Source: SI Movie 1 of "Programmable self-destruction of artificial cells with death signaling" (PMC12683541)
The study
The authors build artificial cells from giant unilamellar lipid vesicles; no living cells are filmed. The membrane mixes DOPC, cationic DODAP and the pH-sensitive lipid CHEMS. Inside are photocaged glucose and the enzyme glucose oxidase. 405 nm light uncages the glucose, which the enzyme converts to gluconic acid. The authors test how the vesicles respond to this internal chemistry.

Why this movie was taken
It compares three 405 nm laser intensities, one per panel: 100% (top left), 5% (top right) and 2% (bottom left). The bottom right panel holds only the label. Magenta is Rhodamine B, the encapsulated fluorescent cargo, imaged by confocal microscopy; no separate membrane channel is labelled. According to the paper, such vesicles hold 10 mM caged glucose, 1 g/L enzyme and 30 µM Rhodamine B in PBS, pH 7.3. Each panel has its own clock in minutes, from 0.00 to 3.42 (100%), 20.70 (5%) and 57.96 (2%), so playback rates differ. Scale bars 20 µm; magnification differs between panels.

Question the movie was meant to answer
What happens to the vesicles and their cargo during 405 nm illumination, and does it depend on laser intensity?

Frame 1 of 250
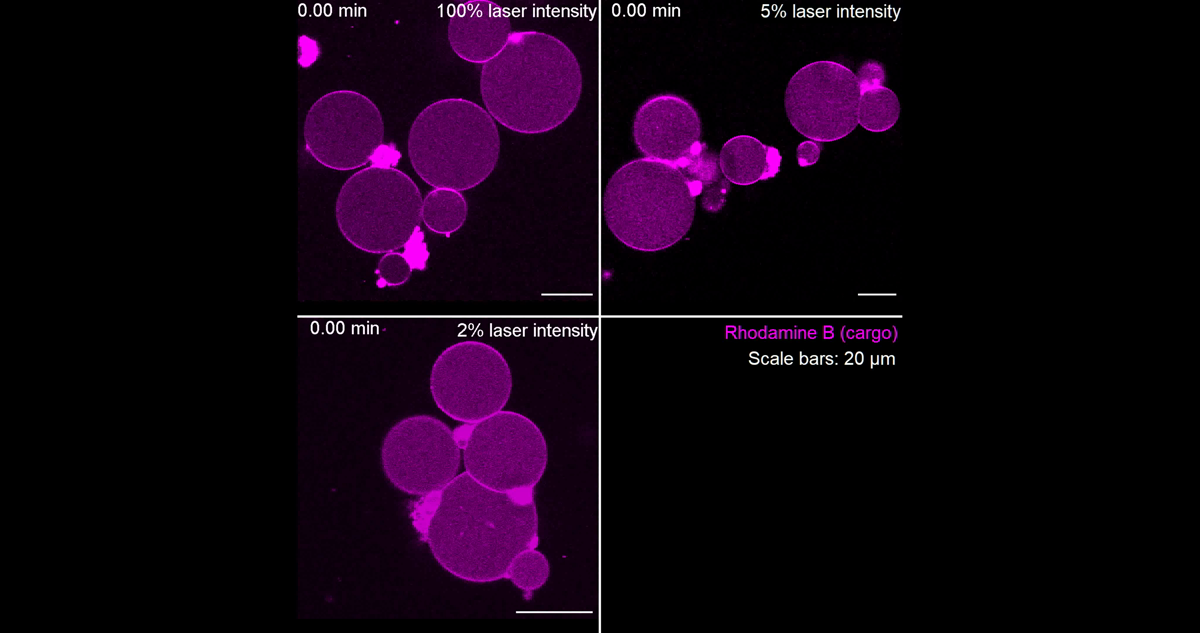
These artificial cells are giant unilamellar vesicles, each a single bilayer around a small reaction chamber, with no metabolism beyond what was loaded. At 405 nm the caged glucose should be released, and glucose oxidase then uses oxygen to turn it into gluconolactone, which hydrolyses to gluconic acid, with hydrogen peroxide as by-product. The acid must first overcome the PBS buffer. As pH falls, CHEMS should lose its negative charge and DODAP gain positive charge, changing headgroup repulsion and lipid packing. CHEMS is known from other liposomes to destabilise bilayers when protonated. Light dose should set the rate of acid production, so the three intensities test whether the membrane's response follows that rate.

At time zero the membranes are intact: the larger vesicles, roughly 20 to 50 µm across, are round, and Rhodamine B fills their lumens evenly against a dark exterior. The brighter rims suggest that some dye binds the bilayer, so rim signal is not purely soluble cargo. Many vesicles touch, and some in the 2% cluster press closely together, so adhesion precedes any response. The intensely bright clumps between them are probably dye-binding lipid aggregates. Vesicle sizes differ between panels, which could also affect timing.

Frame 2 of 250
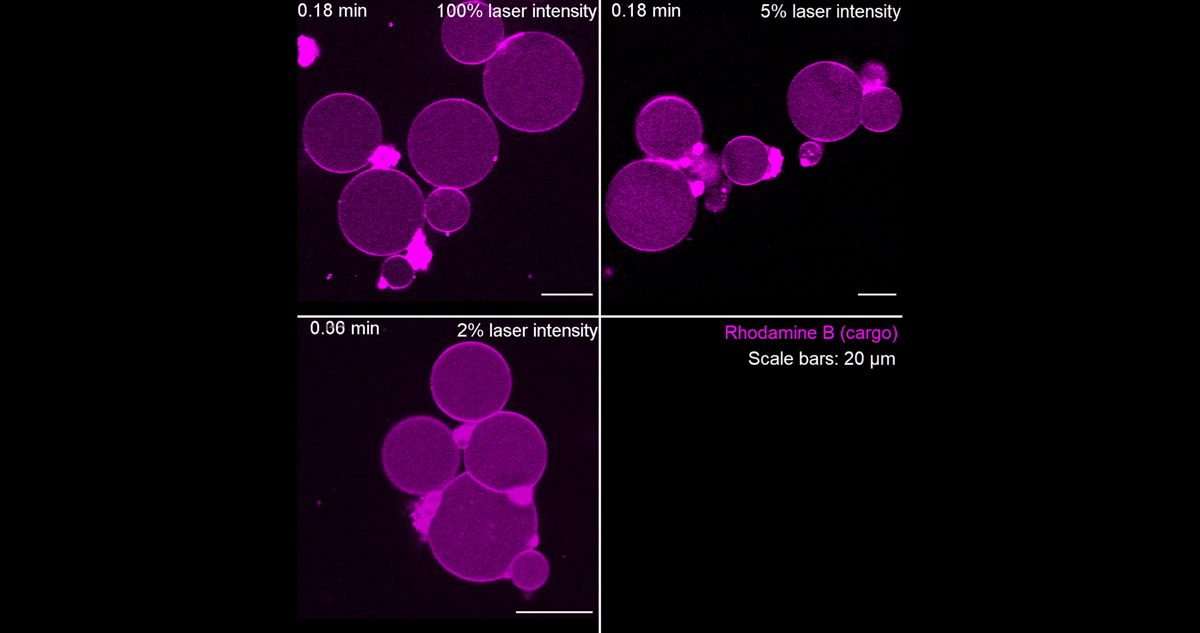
The artificial cells have not yet visibly responded at any dose. After 0.18 min at 100% and 5%, and about 0.36 min at 2%, the larger vesicles keep their size and round outline, and Rhodamine B still fills their lumens against a dark exterior. The bilayers therefore show no detectable leak of this dye.

Uncaging has probably begun, fastest at 100%, but a lag is expected. Glucose oxidase must turn over the freed glucose, the lactone must hydrolyse, and the acid must overcome the phosphate buffer before enough CHEMS and DODAP are protonated to alter packing.

At 100%, neighbouring vesicles shift by a few micrometres, and the uppermost pair shows a more elongated bright patch at its contact. A few bright specks now sit on rims. These could be early lipid rearrangements, but drifting lipid particles or a slight change of focal plane explain them equally well, since specks also appear free in the medium.

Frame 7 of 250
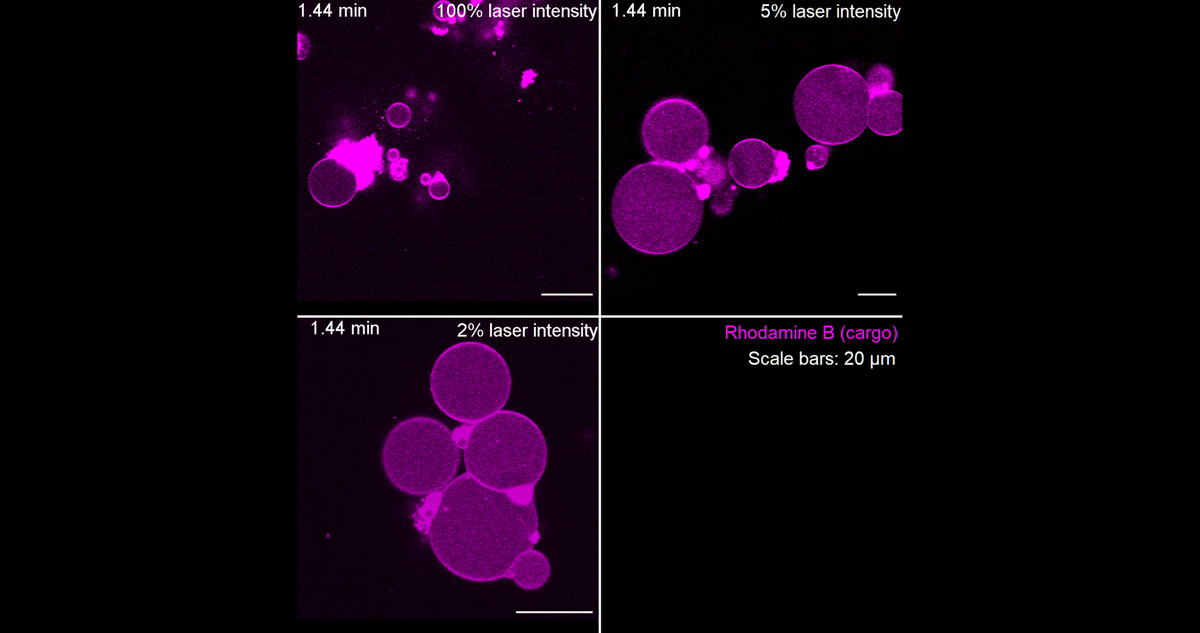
At full intensity the artificial cells have crossed a stability limit and are bursting one by one. The left-hand vesicles collapse first, between 0.18 and 0.54 min, then the one below the centre and the one at the upper edge by 0.72 min, the large upper-right one by 0.90 min and the large central one between 1.08 and 1.44 min. Each loss takes no more than one frame interval and leaves bright clumps, specks or small vesicles, probably collapsed lipid and resealed fragments that retain dye. The soluble Rhodamine B most likely disperses into the medium, where only faint local haze remains.

The central vesicle keeps its width of about 36 µm, so no measurable swelling precedes rupture. Its lumen does dim, by about 17% from 0.18 to 1.08 min, while its rim brightens. Dye moving into the bilayer, which Rhodamine B is known to bind (PMC8876248), slight leakage or bleaching by the strong light could each contribute; most cargo still leaves in one sudden step. Acid protonating CHEMS and DODAP could destabilise the bilayer, but osmotic tension from uncaging products or photo-oxidation could also contribute. The staggered timing probably reflects differences in loading or membrane composition.

At 5% and 2% the vesicles remain intact. If cumulative light alone set the threshold, the first ruptures would come near 4–11 and 9–27 min, respectively.

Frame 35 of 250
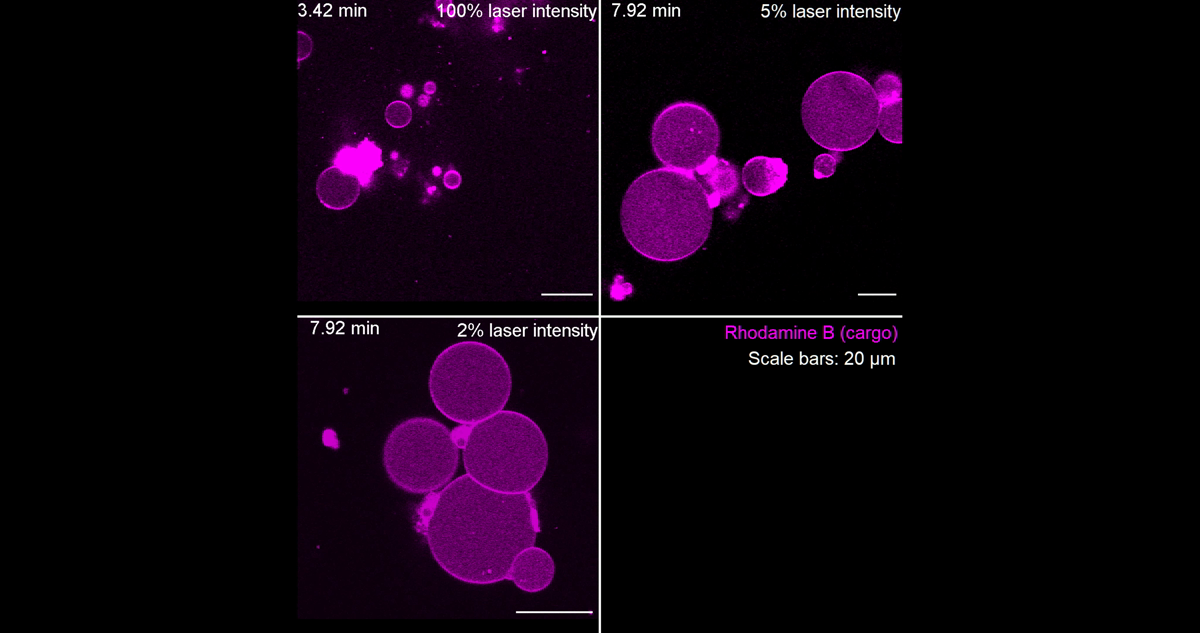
At full intensity the wave of bursting has run its course: by 3.42 min, the end of that recording, only small vesicles, one medium vesicle beside the large lipid clump, a vesicle at the field's edge and debris remain. The medium vesicle survives but is roughly a tenth narrower, so it may be losing membrane to the clump, though a focus shift could also explain this.

At 5% the large vesicles still hold their dye, but the vesicle with the bright lipid cap responds abruptly. Between 7.74 and 7.92 min it narrows by about a fifth, from about 26 to 20 µm, its lumen dims by roughly a fifth and the bright cap expands over its near side, while its neighbours do not change. This is probably a partial burst: a pore opens, some contents escape, over a third of the membrane collapses into the cap, and the remainder reseals. Partial bursting of this kind is known from other charged giant vesicles (PMC8188222). A sudden tilt or movement out of the focal plane is possible, but the rim stays sharp.

At 2% the bright wedge between two vesicles disappears between about 3.4 and 4.7 min while both neighbours stay intact, so loose lipid rearranges or detaches without rupture.

At 7.92 min, the doses equal about 0.40 and 0.16 min at full power, so a cumulative-light threshold remains possible.

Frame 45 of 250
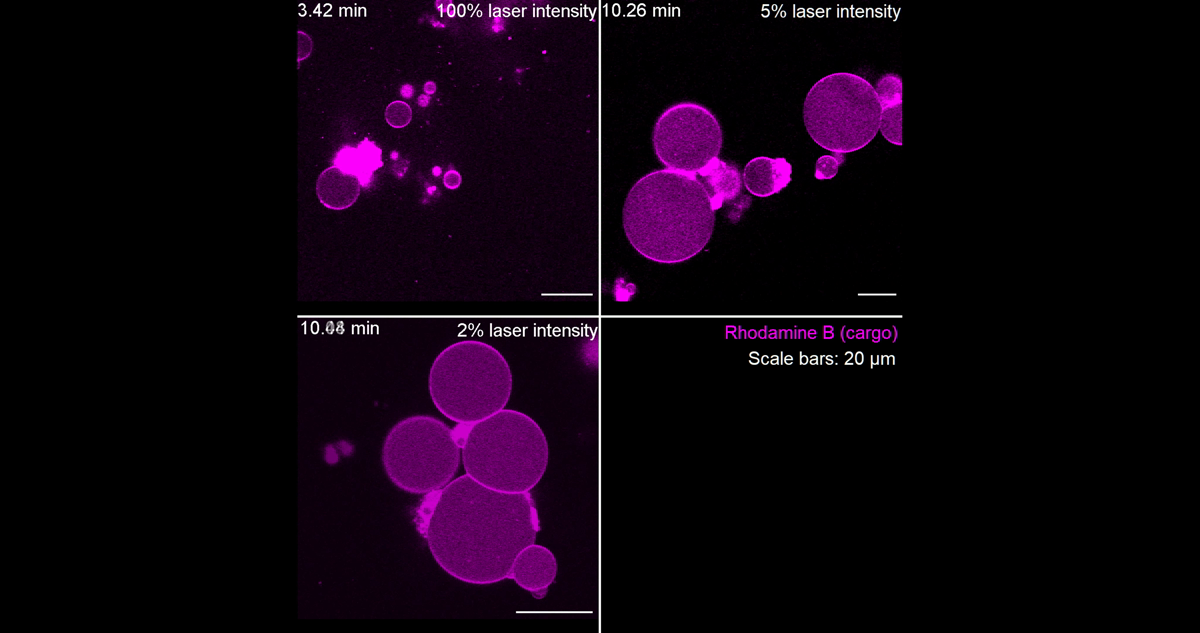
The large artificial cells at both lower doses remain below the rupture limit: at 10.26 min (5%) and about 10.4 min (2%), they are still round, with Rhodamine B filling their lumens and no clear swelling or sustained dye loss. Acid has probably accumulated too little, or too slowly, to destabilise their bilayers.

In light dose, the 5% cells have received about 0.51 min at full power, near the end of the 0.18–0.54 min window for the first full-intensity bursts. Their survival strains a simple cumulative-dose rule but does not exclude it, since some vesicles burst later at 100%. The 2% cells have received only about 0.21 min.

Smaller rearrangements continue. At 5%, the capped vesicle keeps its reduced size while its lipid cap becomes more lobed, so its membrane has not gone on draining into the cap. At 2%, the small attached vesicle again shows a faint, bud-like appendage from about 9 min. Similar appendages came and went on it before about 4.7 min, which suggests a small attached vesicle or particle moving through the focal plane rather than a new bud.

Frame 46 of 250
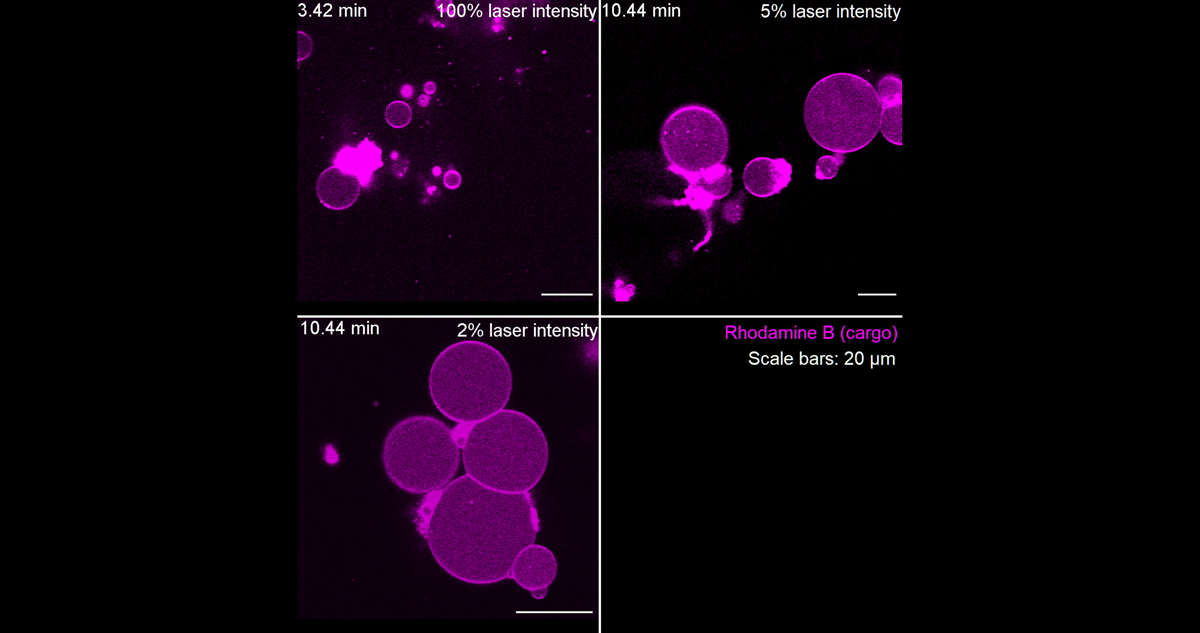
The largest artificial cell at 5%, about 48 µm across, ruptures within a single interval, between 10.26 and 10.44 min. It shows no swelling or dimming beforehand, so this is all-or-none failure as at full intensity. This time its cargo is caught escaping: a faint Rhodamine B haze spreads into the medium on the side away from its neighbours. The bilayer has retracted into a bright clump with a trailing strand where the vesicle had adhered, so a pore probably opened on the free side and the membrane recoiled toward its anchor.

The adjoining vesicle stays intact but moves a few micrometres and now carries bright specks, probably lipid debris on its surface, though internal vesicles are possible.

The light dose equals about 0.52 min at full power, inside the first-burst window at 100%. This fits cumulative uncaging and acid build-up better than my last note suggested, though one event cannot exclude osmotic or photo-oxidative damage. The 2% cells, at about 0.21 min equivalent, remain intact.

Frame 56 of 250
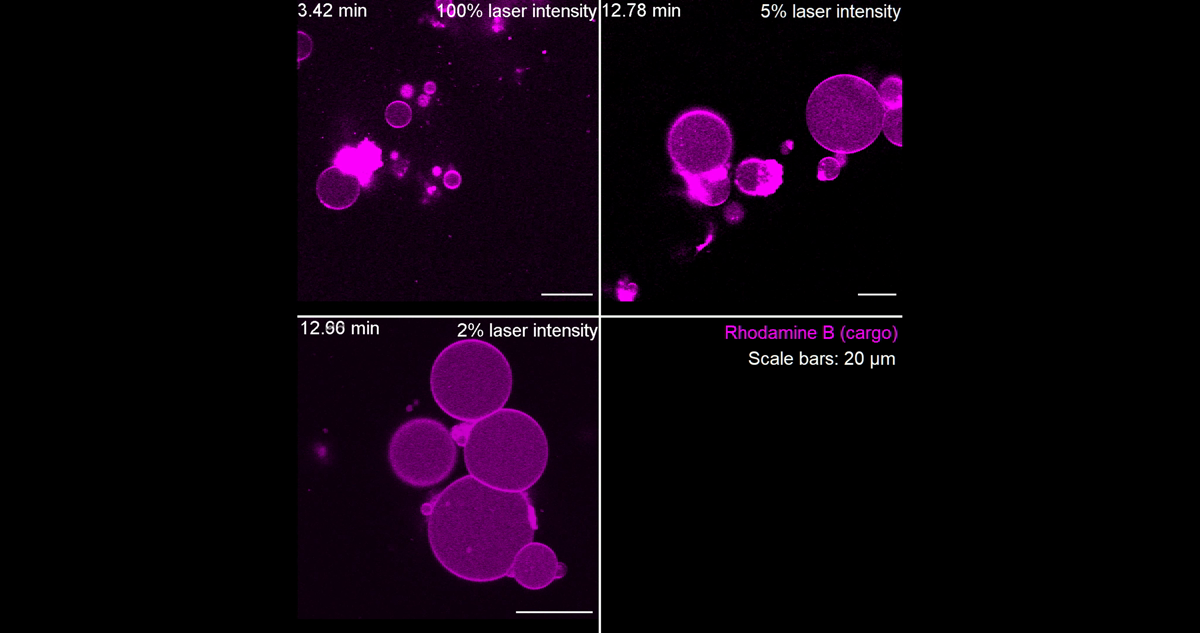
No further artificial cell ruptures in this interval, and the burst one is now only lipid residue. At 5%, the escaped Rhodamine B haze has gone by 10.98 min, as expected for a small dye that diffuses tens of micrometres in seconds. The retracted membrane has compacted into the contact between two surviving vesicles, while the strand remains detached. The neighbouring capped vesicle shows bright lipid spreading over more of its face and a less round outline, so its membrane may be remodelling into the cap, though rotation could look similar.

At 2%, lipid on the side of the largest vesicle largely disappears between about 11.5 and 12.8 min, leaving a small vesicle. The left-hand vesicle parts from its neighbours and appears roughly an eighth narrower, but its blurred rim suggests it moved out of focus. The appendage has shifted around its vesicle, favouring a mobile attached particle or tethered bud.

Doses now equal about 0.64 and 0.26 min at full power. The large survivors at 5% therefore resemble the later bursters at 100%.

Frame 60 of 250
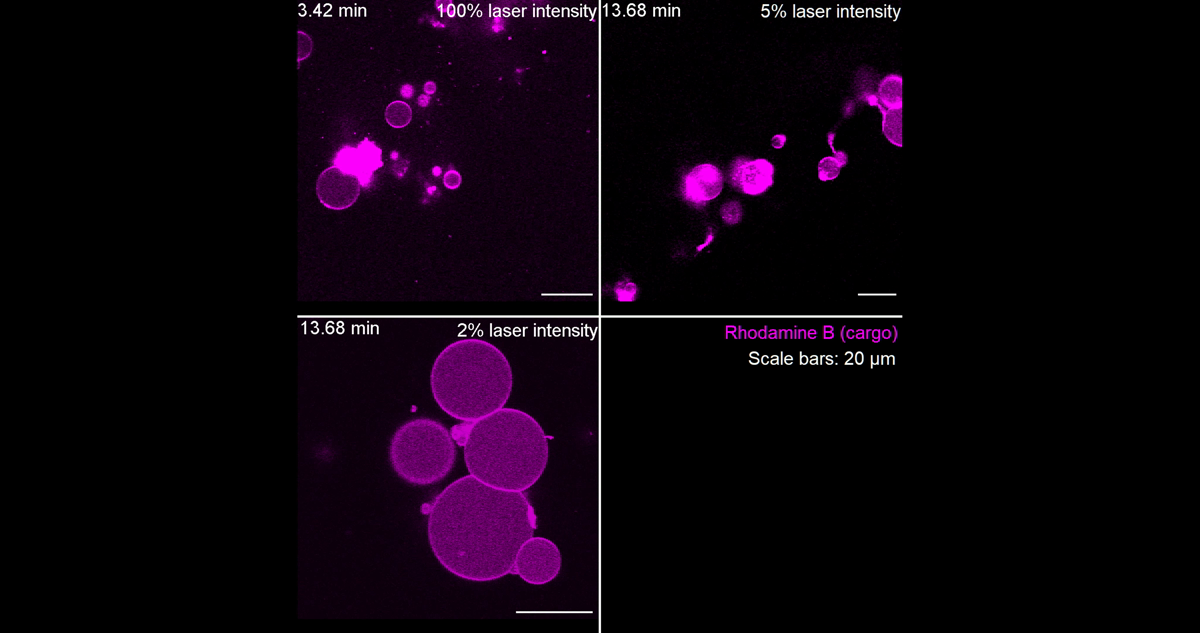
Bursting resumes among the 5% artificial cells, and both remaining large, fully visible ones fail in turn. One about 33 µm across ruptures between 12.78 and 12.96 min, and the roughly 40 µm one between 13.50 and 13.68 min. Each keeps its size and Rhodamine B until the preceding frame, so acid or other photoproducts probably weaken the bilayer invisibly until a pore opens and spreads.

The second membrane retracts toward its adhesion sites, leaving beaded strands leading toward the edge vesicles and a small vesicle below. Adhesion probably anchors the recoiling lipid. The smaller neighbours survive both ruptures. The capped vesicle becomes covered by coarse bright lipid by 13.32 min, through collapse, remodelling or rotation.

These ruptures come at about 0.65 and 0.68 min full-power equivalent, still within the 100% bursting period. The 2% cells, at 0.27 min, keep their cargo; the small attached vesicle shifts along its neighbour and its appendage is no longer visible, whether resorbed, detached or rotated away.

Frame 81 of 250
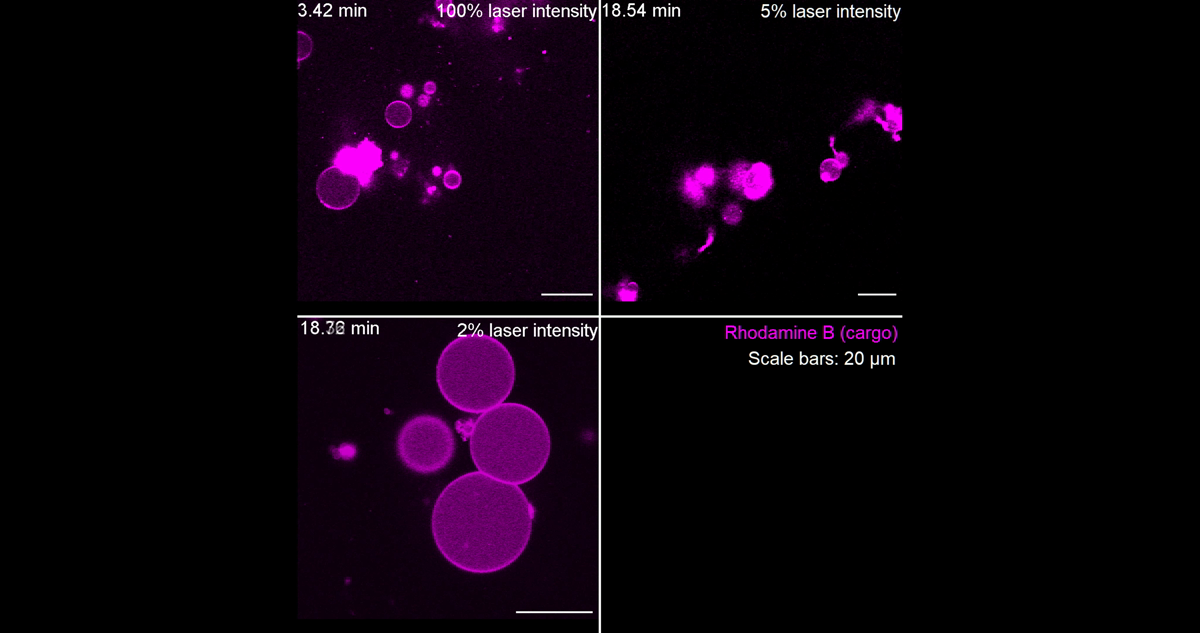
The remaining 5% artificial cells now fail too, so few recognisable vesicles are left there. A vesicle about 20 µm across, beside the lipid-covered one, loses its round outline between 15.30 and 16.38 min, leaving bright clumps. The two adhering vesicles at the field's edge follow, the lower between 16.92 and 17.64 min and the upper by 18.54 min. These losses, at about 0.8–0.9 min full-power equivalent, still fall within the 100% bursting period. The tethered small vesicle persists, so survival again varies between vesicles.

At 2%, the small vesicle attached to the largest one vanishes between 16.92 and 17.64 min, soon after a bud-like speck appears on it. At about 0.34 min equivalent it could be the first rupture at this dose, but no clear residue remains, so detachment is equally possible. The three large adhering vesicles keep their Rhodamine B and appear about 3–5% narrower, perhaps through slight volume loss or a focus shift.

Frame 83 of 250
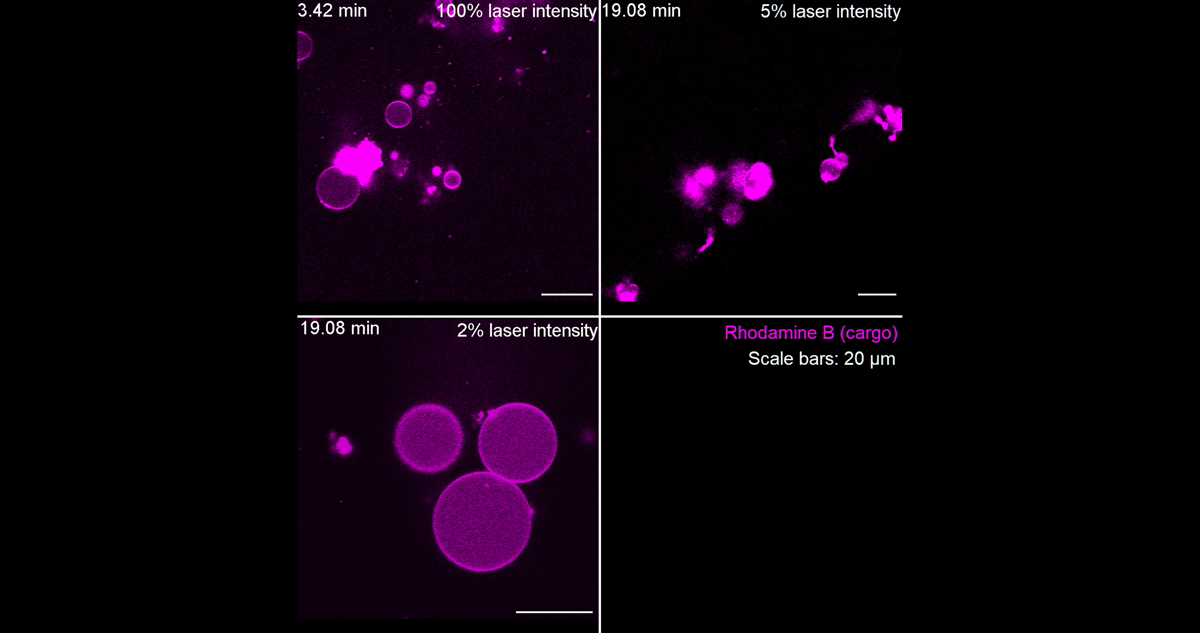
The 2% artificial cells now clearly cross the stability limit: the upper vesicle, about 20 µm across, ruptures between 18.72 and 19.08 min. It keeps its size until the end; its half-dimmed appearance partway through is overlap of successive recordings, not slow leakage. A slight haze in the medium where it sat is probably escaping Rhodamine B. Little residue remains, except perhaps lipid added to the clump now on its former neighbour, into which the membrane may have recoiled.

That neighbour shifts about 2 µm but stays intact and attached to the largest vesicle, so rupture does not spread directly through contact. The left vesicle moves and looks wider with a sharper rim, supporting the earlier focus explanation over real shrinkage.

The dose, about 0.38 min at full power, falls within the first-burst window at 100%. It is close to the probable partial burst at 5% (about 0.39 min) and below the first complete rupture there. This fits cumulative photochemistry; slower delivery may also give the enzyme and lactone hydrolysis more time. At 5%, no further vesicle fails.

